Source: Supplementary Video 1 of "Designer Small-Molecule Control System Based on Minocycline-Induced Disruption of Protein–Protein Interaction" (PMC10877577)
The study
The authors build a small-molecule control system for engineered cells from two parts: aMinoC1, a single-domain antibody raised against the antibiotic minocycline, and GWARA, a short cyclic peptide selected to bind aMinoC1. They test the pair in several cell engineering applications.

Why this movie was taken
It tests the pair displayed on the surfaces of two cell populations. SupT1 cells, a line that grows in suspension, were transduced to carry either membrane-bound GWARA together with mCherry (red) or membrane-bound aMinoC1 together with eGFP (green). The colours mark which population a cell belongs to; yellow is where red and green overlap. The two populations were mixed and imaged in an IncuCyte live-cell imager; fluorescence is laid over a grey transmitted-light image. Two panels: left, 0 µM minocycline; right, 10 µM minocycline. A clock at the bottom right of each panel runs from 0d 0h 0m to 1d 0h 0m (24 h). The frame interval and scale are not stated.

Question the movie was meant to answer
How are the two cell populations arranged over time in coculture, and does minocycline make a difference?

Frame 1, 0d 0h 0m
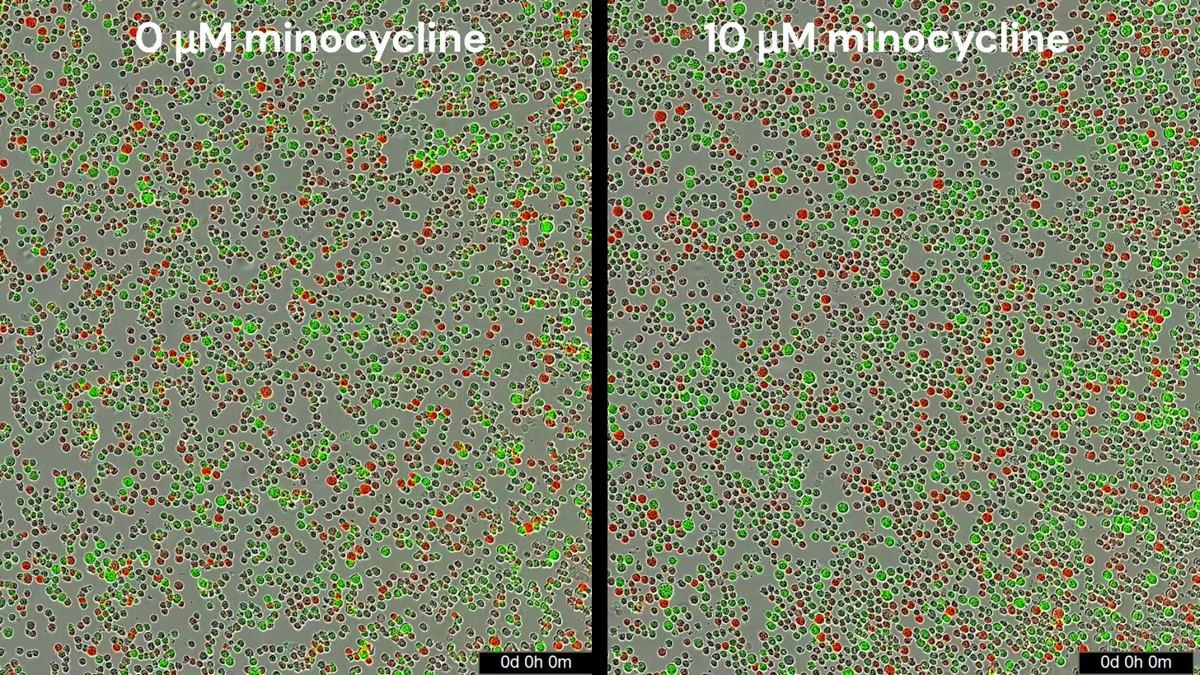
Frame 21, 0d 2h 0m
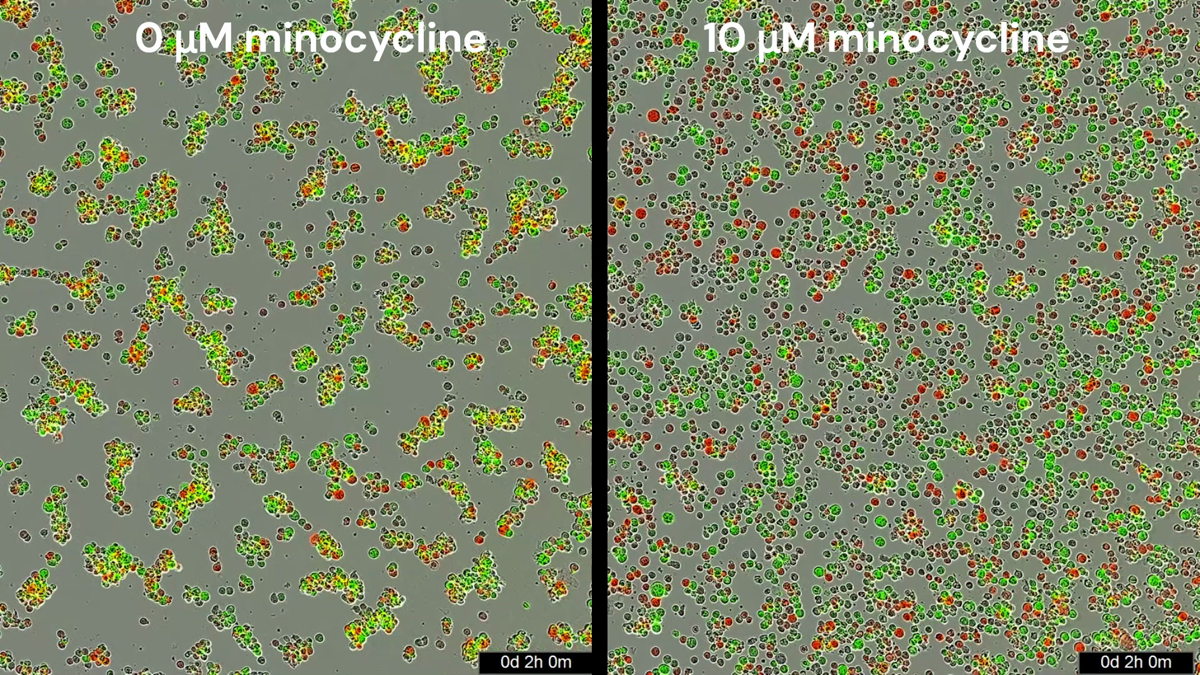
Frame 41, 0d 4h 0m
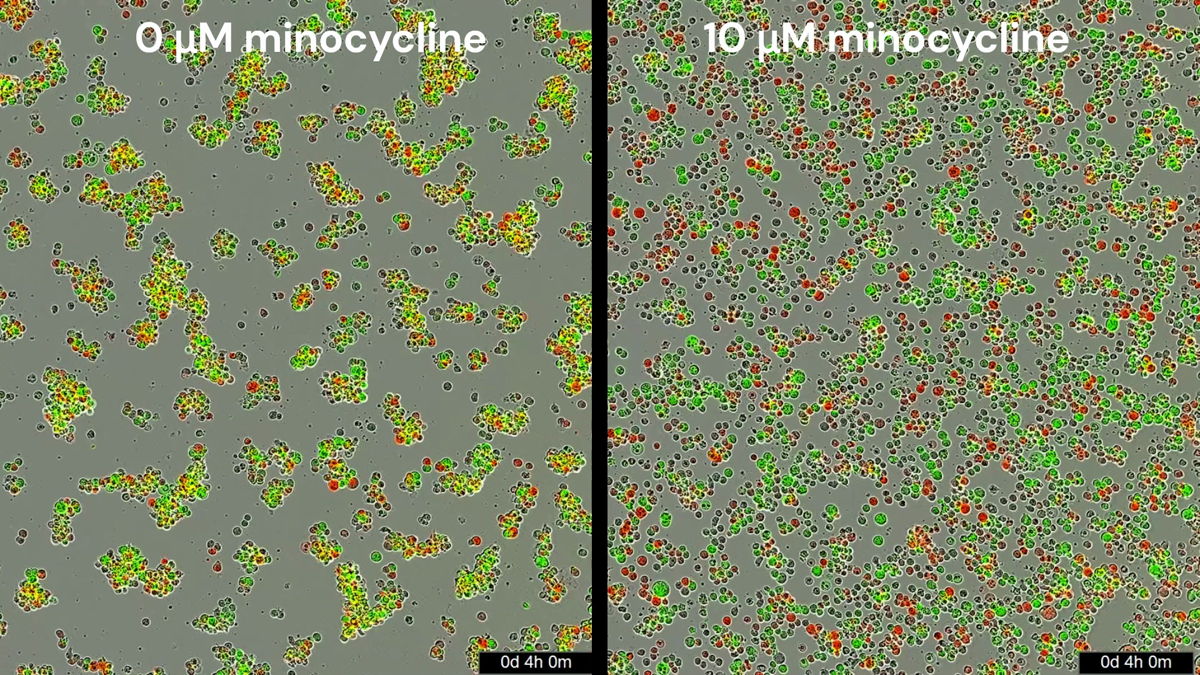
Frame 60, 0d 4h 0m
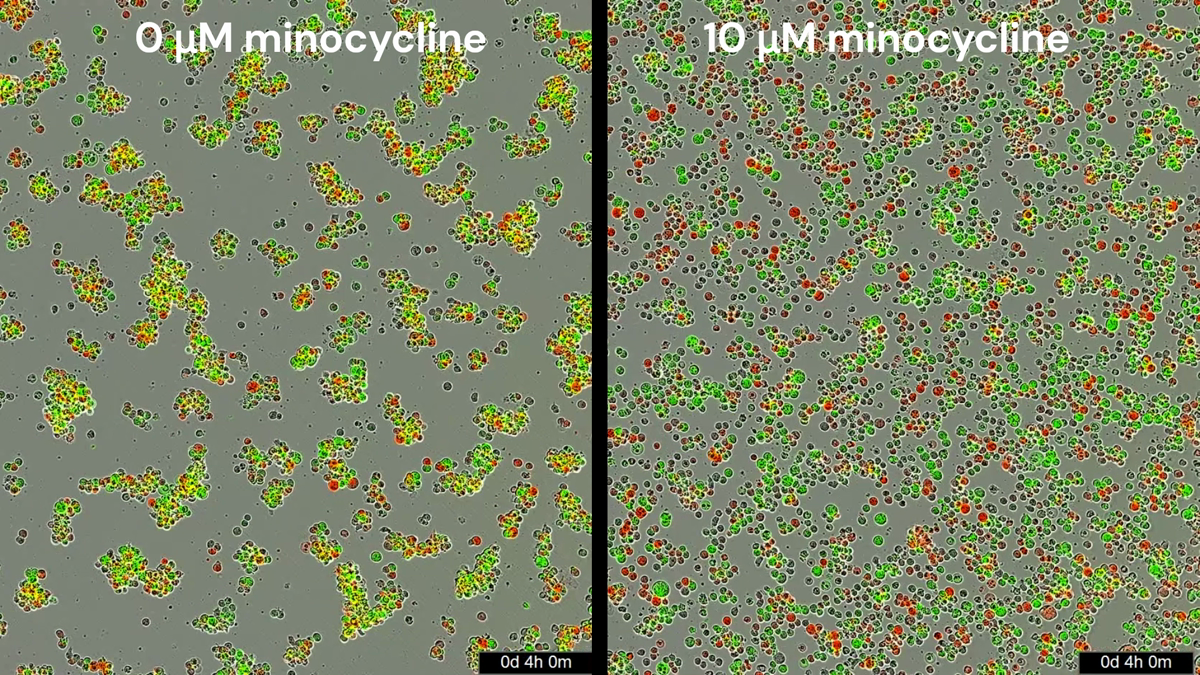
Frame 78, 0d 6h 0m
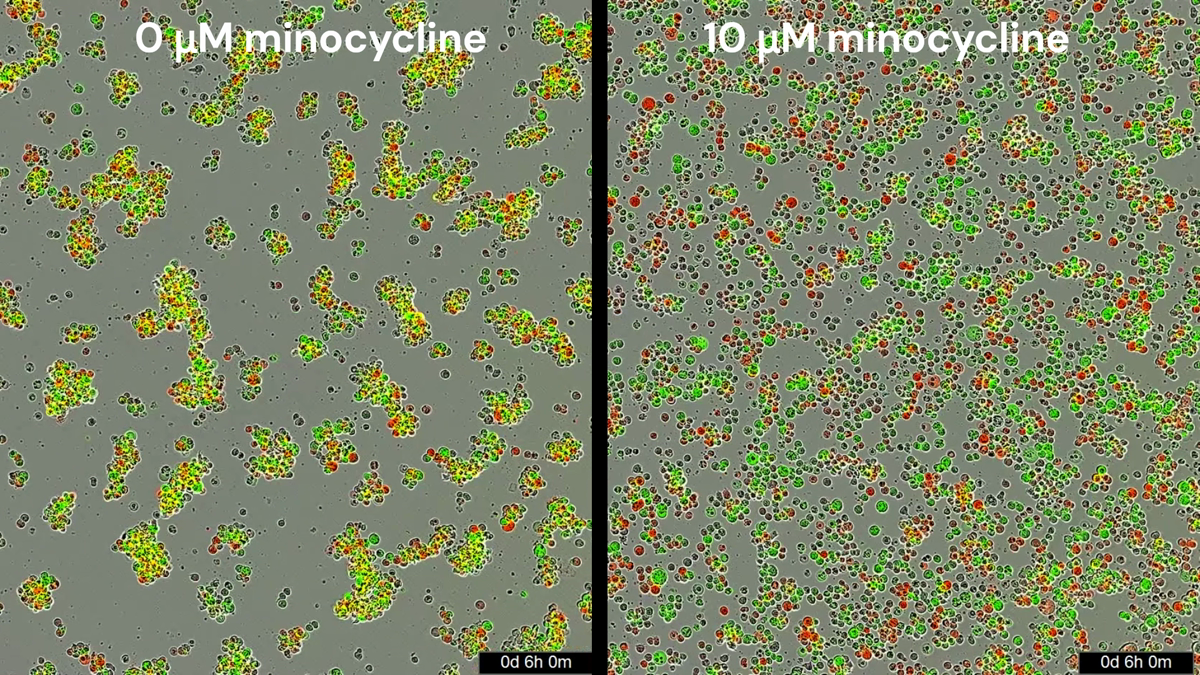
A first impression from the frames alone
Fast gathering may be contraction of a linked cell network, not only capture of drifting single cells. Seen: without drug, a nearly field-wide layer of short chains and small groups becomes separate compact or branched clumps with wide bare floor by 2 h. Over the same early period under drug, several bright mCherry cells hardly move. If untreated SupT1 cells wander as little, chance collisions alone seem too slow to sweep nearly all of them into clumps in 2 h. Inference: GWARA-aMinoC1 contacts may first join chains into a near-continuous network, which then breaks up and retracts by cortical tension or motility, much like dewetting of a thin film. Alternatives are that minocycline or crowding slows the treated cells, or that plate handling moved the untreated ones. The 2 h gap hides the process.

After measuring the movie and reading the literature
Do sticky cells contract as one net?
Engineered sticky cells gathered into clumps within two hours, but in the one starting image they lay almost as randomly settled cells would, with no sign yet of bonds between the two types, so a contracting net is neither shown nor excluded.

Three tests that would settle this cannot be run: imaging inside the first 2 h, blocking actin or myosin, and following receptor-free cells. The movie holds 13 images at 2 h steps, and the gathering falls between two of them, in one field.

The gathering is real. Without drug, covered area drops from 0.758 to 0.427 in one step, then only to 0.341 by 24 h; with drug it drops from 0.857 to 0.747 and stays there. The authors plot the same fast rise in three experiments (Figure 5G).

The low movement under drug also holds: 89 of 135 bright red objects are found within 10 px after shift correction, against 11 by chance; matched median 2.6 px, a third of the cell spacing. These cells are crowded and in drug, so untreated free movement is unknown.

Was a network already there? Of 1,653 touching pairs in the no-drug start, 0.466 are red-green, the shuffled level (z -1.2). Simulated bonding would show after only 1.6 px of movement (z 4.0), assuming colours are read without error. Contacts per cell are near random at short range but slightly high at 16 px, by about 5 sd; the drug panel is more clustered than random. So the visible chains are largely what crowding gives. This speaks about 0 h only: any-colour links span the field at 13-14 px, so a net could form soon after.

Is local wandering fast enough? Not clearly. No simulated setting reaches observed cover within the measured 5.5-10.0 px per 2 h. Strong short-range adhesion with piling comes near (0.508 at 10 px, 0.396 at 16 px; observed 0.427), but its clumps are too small. A longer reach of 14 px, without piling, at 16 px matches cover, number and size best (0.444, 142, 1,950; observed 0.427, 150, 2,813). That partly supports the first reader's doubt: some pull across gaps, or faster drug-free movement, seems needed. It does not single out sheet contraction, since the simulated pull is pairwise and local.

I favour local adhesion-driven gathering of a crowded, nearly random layer, at about 0.6. A torn and retracting sheet has about 0.15, and 0.12 in its full active form. Handling is unlikely as main cause, assuming one plate. Engineered adhesion assembly is known (PMC9892004), as are adhesion then contraction (PMC7370299) and motility-limited aggregation (PMC7787963). What is left is kinetic detail in a new cell pair, so interest is low.

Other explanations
1. Linked network forms after 0 h, then tears and retracts by active pulling (first reader): about 0.15. For: passive simulations at measured movement fall short, and a longer reach fits better; branched clumps at 2 h; all-cell links span the field at 13-14 px. Against: no red-green bond signal at 0 h. The unseen interval cannot exclude it.
2. Capture of freely wandering single cells without pulling or piling: about 0.15. Without overlap, moderate attraction (eps 4) needs rms 40-80 px per 2 h, strong attraction (eps 8) between 16 and 32 px (cover 0.550 and 0.418), against 5.5-10.0 px measured under drug. Drug-free single-cell movement is unmeasured, so this stays open.
3. Handling, settling or convection as main cause: about 0.10. For: the drug panel also changes mainly in its first step. Against: its matched cells moved little then (median 2.6 px, rms 5.8; next interval 2.7 and 5.5). Assumes same plate and run.
4. Minocycline slows treated cells: untestable, no receptor-free control found; would make the mobility comparison invalid. One search abstract reports slower ovarian cancer cells.
5. Crowding cages drug-panel cells: plausible, about 30% more detected cells; same consequence. 4 and 5 can hold with any of the above.

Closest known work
Nearest opened: PMC9892004 (selected passages): synthetic adhesion molecules, including nanobody-antigen pairs, drive cell assembly; tethers without an intracellular domain spread little. Same: engineered heterophilic binding. Differs: L929 cells, interfaces and sorting. Left as new here: only the 0-2 h kinetics and near-random start of a settled SupT1 layer.
PMC7370299 (passages): IncuCyte imaging, adhesion then contraction into ovarian spheroids over 24 h, blocked by a peptide. Differs: native Nectin-4, round-bottom wells, slower.
PMC7787963 (passages): in flat low-attachment wells slower fibroblast motility goes with failed aggregation; closest to the capture rival.
PMC3995717 (passages): CLL lymphocytes make transient contacts by amoeboid movement and filopodia, a possible source of longer reach.
PMC6023212 (only a reference-list passage returned): not used.
PMC8358442, PMC8074759 (search abstracts only): spheroid coalescence; protrusion-assisted clustering.

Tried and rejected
Hole-filled mask saturated in dense fields, replaced. Nearest-red distances without shift correction were inflated. Optimal transport: sampling floor about 13 px, weak evidence. Single random layout replaced by 12 per disc size. Isolated no-drug singles: too few for motility. Neighbour colours after clumping: over half of the cells are lost to stacking, so later no-drug values are unused; the drug panel's same-colour bias (z -2.2 to -3.8 at 2-6 h) may be colour spill and is not claimed. Weak attraction in the drug panel left rendered cover at 0.82, against a rendered start of 0.838, while eps 4 at 8 px gave 0.758 (observed 0.857 to 0.747): a hint of residual sticking under drug, not tested. Searches for dewetting of cell layers returned mostly materials papers.

